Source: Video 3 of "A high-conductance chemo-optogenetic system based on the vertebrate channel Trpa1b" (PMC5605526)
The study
The authors test a chemo-optogenetic tool in zebrafish and cultured cells. It pairs the zebrafish cation channel Trpa1b with small-molecule ligands, such as optovin, that are sensitive to violet light.

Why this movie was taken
It belongs to the subcellular illumination tests in living larvae. The label reads "ngn1:trpa1b-2A-EGFP in trpa1b-/-": a mutant lacking its own Trpa1b, with zebrafish Trpa1b put back mosaically under the neurogenin1 promoter. The cell is a Rohon-Beard sensory neuron in the trunk. EGFP, made from the same construct, marks the cell expressing the channel; it is not an activity or calcium sensor. The larva was pretreated with 10 µM optovin. Here the light is aimed at the neurite; a companion movie targets the cell body. A red rectangle marks when and where light is delivered. Single panel, single-plane laser scanning confocal time series; the printed clock runs from 0 to 30 s over 19 frames. No scale bar is given; the larva's age is not stated for this movie.

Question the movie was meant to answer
What happens, if anything, in the field of view when only the neurite of one channel-expressing neuron is illuminated?

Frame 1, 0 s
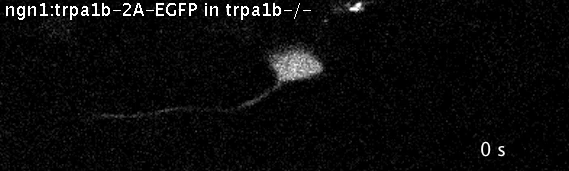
The neuron is at rest, holding a light-gated channel that has not yet been deliberately triggered. It is a Rohon-Beard cell, a touch and irritant sensor whose soma lies in the dorsal spinal cord. In zebrafish generally, these cells send central axons along the cord and a peripheral axon that branches in the skin. Depolarisation in the periphery fires spikes that travel to the cord and, through interneurons and motor neurons, contract trunk muscle.

Trpa1b normally opens when reactive chemicals modify its cysteines. Optovin lets violet light drive a similar, reversible modification, so cations enter and the cell can fire. With native Trpa1b missing, only neurons carrying the transgene should respond this way. The experiment asks whether channels in the neurite alone can start that chain; because EGFP does not report activity, any answer must come from movement.

EGFP, separated from the channel by the 2A sequence, fills the soma and one thin, unbroken neurite, probably a central axon given its course, though one plane cannot settle this. Its other processes may lie out of focus. No light rectangle is present, and the neurite is unblurred, consistent with a still larva. The bright body nearby could be another expressing cell or autofluorescence.

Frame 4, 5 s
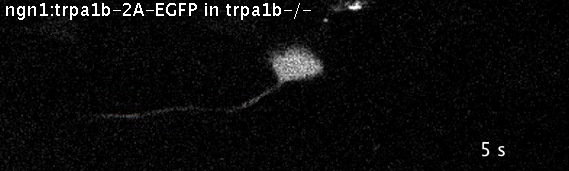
The neuron and the larva around it stay at rest through these first five seconds. The soma and neurite hold their position and shape, the small spot and bright body nearby stay in register with them, and slight changes in how well the thin neurite shows are no larger than scan noise. The trunk muscle has therefore not contracted visibly.

No light rectangle has appeared, so this stretch works as a baseline. Optovin is already in the tissue, and the scanning beam that excites EGFP is sweeping the whole cell, yet together they evoke no movement. That fits optovin's need for violet light: the imaging wavelength, probably blue, seems to modify too few Trpa1b channels to drive an escape-like twitch. Weak channel opening or even isolated spikes could still pass unseen, because EGFP does not report them. Five seconds is also too short to rule out occasional spontaneous movements later.

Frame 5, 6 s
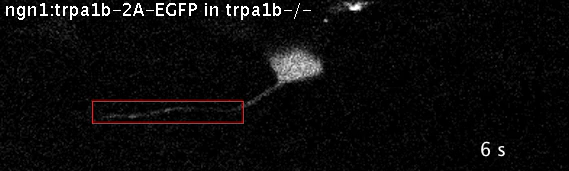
The neuron's distal neurite is now marked as the target of light, while its soma and the short stretch of neurite joining it lie outside the marked region. Once violet light arrives there, it should excite optovin bound to Trpa1b, so channels would open, letting in sodium and calcium. If enough open, the local depolarisation would trigger spikes that travel along the axon.

No behavioural response is visible yet: the neurite keeps its course, and soma and neighbouring bright body stay in place, so the trunk muscle has not visibly contracted. The neurite inside the rectangle is as bright as in earlier scans, and neither this nor any other EGFP change could report channel opening.

This single frame cannot separate failure from delay, nor show whether the light was on during this scan or only follows it. In another larva from this study, with Trpa1b back in many Rohon-Beard neurons, the body was bending within about 50 ms of a whole-field flash. A thin neurite may hold fewer channels and take longer, and a brief twitch between scans could be missed.

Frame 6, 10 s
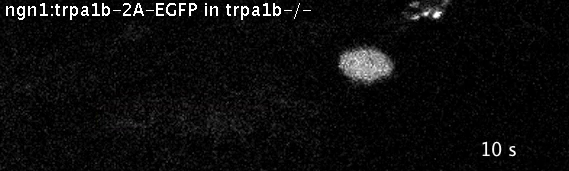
The larva has moved, most likely because its trunk muscles contracted after the neurite was illuminated. The soma has shifted by about 1.35 times its own width, away from the neurite's side, and the bright body nearby has shifted about equally. The whole tissue was therefore carried along; the cell did not migrate. The soma's rounder outline, the loss of the small nearby spot and the missing neurite, with only faint haze near its old course, fit tissue tilting or moving out of the focal plane, not axon loss.

The light rectangle is gone, and the move follows a quiet baseline. About 4 s separate this scan from the last, against about 1.5 s before, so the light pulse probably fell in the pause and the contraction itself went unrecorded. Trpa1b opening in the neurite probably fired spikes that recruited motor circuits, without deliberate light on the soma. In younger larvae, channelrhodopsin in one Rohon-Beard cell is enough to bend the trunk, but that response is lost when the hindbrain is cut off from the cord (PMC4904276), so the path here may run through the hindbrain as well as the spinal cord. One trial cannot exclude spontaneous movement, or scattered light reaching the soma or other expressing cells. The exact delay, and whether the muscles are still contracting or the larva has settled in a new position, remain unclear.

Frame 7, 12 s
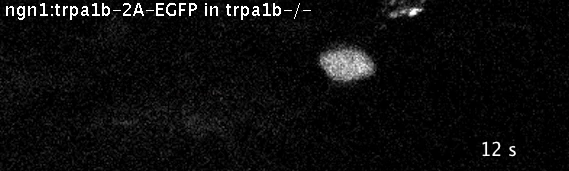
The larva is moving back toward its resting position, though it has recovered only part of the earlier displacement. The soma has shifted about a third of its own width toward the neurite's side, opposite to the first movement, and the bright body nearby has moved by a similar amount, so the whole tissue is again being carried. The neurite is still not resolved, and the soma is only slightly more angular, so the tissue probably remains tilted or off its original plane.

This resolves part of the earlier uncertainty: at 10 s the larva had not settled into a fixed new position. Contracted muscle is probably relaxing while the body and any mounting gel recoil, though a weaker second contraction would look similar. Zebrafish twitches usually last well under a second, so slow recoil may explain movement this late. No light rectangle is present; with violet light off, optovin-modified Trpa1b should be closing, which would remove the sensory drive, but EGFP cannot show that.

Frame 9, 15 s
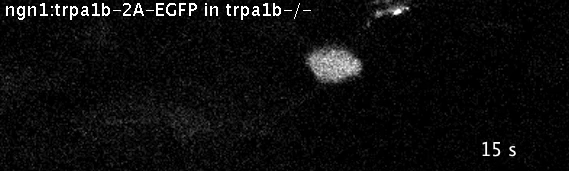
The larva keeps settling back toward its resting position, and the return is slowing. The soma moves about a quarter of its width further toward the neurite's side, with most of that shift in the first half of the interval. The bright body travels almost the same distance, and the haze near the neurite's course keeps pace, so the tissue is still moving as a unit.

This smooth, decelerating drift in one direction looks more like passive recoil of the body and any mounting gel than a second contraction, which would probably be abrupt. It weakens that alternative from the last note, though low residual muscle tone could also fade this way.

Two stretches of neurite are faintly visible: one running from near the soma along the expected course, and a short thin line within the haze farther out, close to where the lit part lay. They are probably the neurite coming back toward the focal plane, which would support the earlier reading that it was out of focus rather than lost. Both are far dimmer than before the movement and no line joins them. No light rectangle is present and no new twitch is visible, so the response does not appear to be sustaining itself after the light.

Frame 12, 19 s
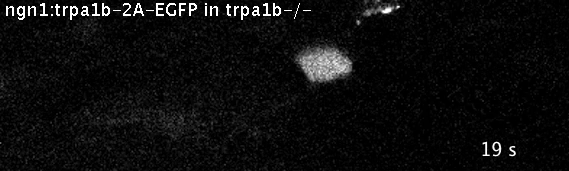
The larva is still creeping back toward its resting position, now by slow mechanical settling rather than behaviour. The soma moves about a fifth of its width further toward the neurite's side, in small and slightly shrinking steps, and the bright body moves with it. Recovery since 10 s is about three-quarters of a soma width, still short of the original displacement of more than one width.

Muscle relaxation alone should be over far sooner, so the slow tail probably reflects viscoelastic recoil of the body and any mounting gel; fading muscle tone remains possible. No abrupt reversal or new twitch appears about 13 s after the light was marked, as expected if optovin's action on Trpa1b reverses and the sensory drive has ended.

The soma regains its angular outline and the small nearby spot sharpens, suggesting the tissue is tilting back toward its original plane. The neurite follows only in part: the stretch beside the soma and the thin line farther out both persist through these scans, at roughly steady strength and well below their original contrast. Their persistence makes passing noise an unlikely source and supports a surviving axon, but the stretch between them is not resolved.

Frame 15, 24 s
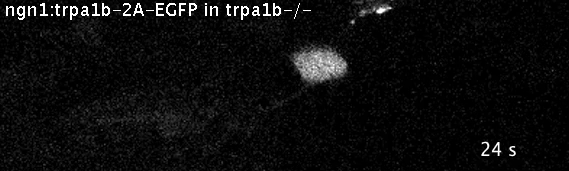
The neuron's proximal neurite is coming back into the focal plane as the larva finishes settling. Its faint line strengthens over the last few seconds and now joins the lower corner of the soma on the neurite's side, along the expected course. This supports the earlier reading that tissue tilt hid the neurite and that this stretch was not lost. Farther out, near where the light was aimed, the thin line persists within the haze without strengthening, so part of the distal axon is probably present, but its continuity with the proximal part cannot yet be judged.

The soma and bright body creep together by only about a tenth of a soma width toward the neurite's side, about half the shift of the previous interval. Such slow, fading movement fits viscoelastic recoil of the body and any mounting gel.

No new twitch is visible some 18 s after the light was marked, although EGFP excitation continues. The motor response was therefore transient, consistent with optovin's reversible action on Trpa1b, though adaptation in the sensory neuron or spinal circuit could also end it.

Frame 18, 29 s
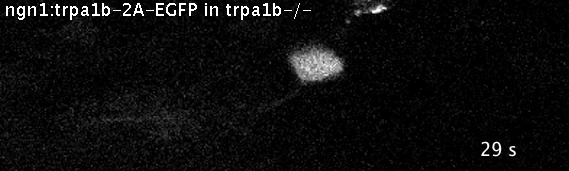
The neuron's distal neurite, in the region targeted by the light, now stands out more clearly from the haze. The thin line along its old course has gained about a third in contrast since 24 s, reaching roughly two-thirds of its strength before the light, while the proximal stretch still joins the soma at little more than a third of its original strength. At least part of the illuminated neurite therefore probably survives, and tissue tilt explains its disappearance better than axon loss. The middle stretch is still unresolved, so continuity is not shown.

The soma and bright body creep together by less than a tenth of a soma width toward the neurite's side. The larva is still settling, and the soma remains about two-fifths of its width short of its starting position.

About 23 s after the light was marked, no second twitch is visible. The movie therefore shows one transient movement after neurite illumination, consistent with Trpa1b channels in the neurite being enough to recruit motor circuits. It remains one trial: spontaneous movement and scattered light need repeats and controls without optovin or the transgene.

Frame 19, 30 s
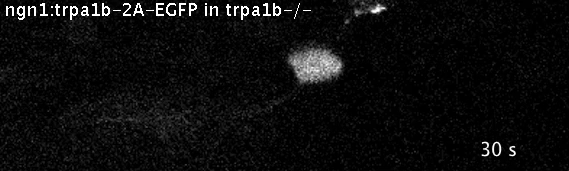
The larva is almost still in this last second, so the recording ends with the body nearly settled after one transient movement, but not back where it began. The soma shifts by only about a hundredth of its width toward the neurite's side, in line with the fading recoil, and remains close to two-fifths of its width from its starting position. No new twitch appears.

The neuron's proximal stretch and the line in the distal region both hold the strength they had at 29 s. The proximal trace can be followed a little way past the bend toward the distal part, but the middle stretch beyond it does not rise above the haze. Two stretches lying along one old course favour an intact axon that tissue tilt carried out of focus; continuity is likely but not proven.

An intact-looking soma and two surviving stretches of neurite fit reversible Trpa1b activation without gross damage. They cannot show whether the channels have closed or whether the neuron could respond again; a second light pulse would test that.

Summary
Rohon-Beard neurons sense touch and irritants and relay spikes through the spinal cord to trunk muscle. This one carries Trpa1b in a larva lacking its own; optovin should let violet light open the channel. EGFP shows the cell's shape, so only movement reports a response. From 0 to 5 s the larva stayed still despite optovin and the imaging scan. At 6 s the light rectangle covered the distal neurite and excluded the soma, with no movement yet. After a longer pause between scans, soma and neighbouring bright body had by 10 s shifted together by about 1.35 soma widths, probably because trunk muscle contracted, and the neurite had left the focal plane. From 12 to 30 s the tissue drifted back ever more slowly, probably by recoil, with no second twitch. At 30 s the soma remained almost two-fifths of its width from its starting position. Faint proximal and distal neurite stretches reappeared by about 15 s and strengthened after 23 s, favouring tilt over axon loss; the stretch between them was never resolved.

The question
After neurite-only illumination, the larva moved once and then gradually settled back. The quiet frames at 0–5 s, the light rectangle at 6 s, and the shared displacement of soma and bright body at 10 s show this; 12–30 s show the incomplete return. The movie answers clearly what happened in the field, but only partly why. The timing fits neurite Trpa1b triggering spikes that recruit motor circuits, yet no spikes or channel opening were recorded. Two other movies of the study help. Light on another cell's soma region was also followed by one shared displacement at 10 s, of about three-quarters of a soma width, and a slow, incomplete return. Under a whole-field flash, an optovin-treated mutant without the transgene stayed still, while one with Trpa1b in its Rohon-Beard neurons was bending within about 50 ms. Work with channelrhodopsin shows that one Rohon-Beard cell can drive a trunk bend, through a path that needs the hindbrain (PMC4904276). None of this excludes, for this trial, spontaneous movement, direct effects of the focused light, or scattered light reaching the soma or other expressing cells. Repeats are needed with the same focused light in larvae lacking optovin or transgene, and on nearby empty tissue.

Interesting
First, the soma moved mainly along the neurite's general direction. If that neurite is a central axon following the cord, tissue was displaced lengthwise, perhaps by contraction elsewhere in the trunk. Confidence is low; wide-field, high-speed imaging of both body sides would show where contraction starts.

Second, recovery took over 20 s and remained incomplete, here and in the companion larva. Gel and tissue recoil is the likeliest cause, but lingering muscle tone is possible. Confidence in recoil is moderate; compare passive displacement of a paralysed larva in the same gel, and record from motor nerves during a light trial.

Third, haze appeared around the neurite's old course after the movement, drifted back in step with the soma, and persisted to 30 s, so it belongs to the moving tissue. It could be the defocused axon, skin endings of this or other expressing neurons, or autofluorescent tissue brought into the plane by tilt. Confidence in a plane change is moderate, but in the source low; volume stacks before and after light, plus a transgene-negative sibling, would separate these and test axon continuity.

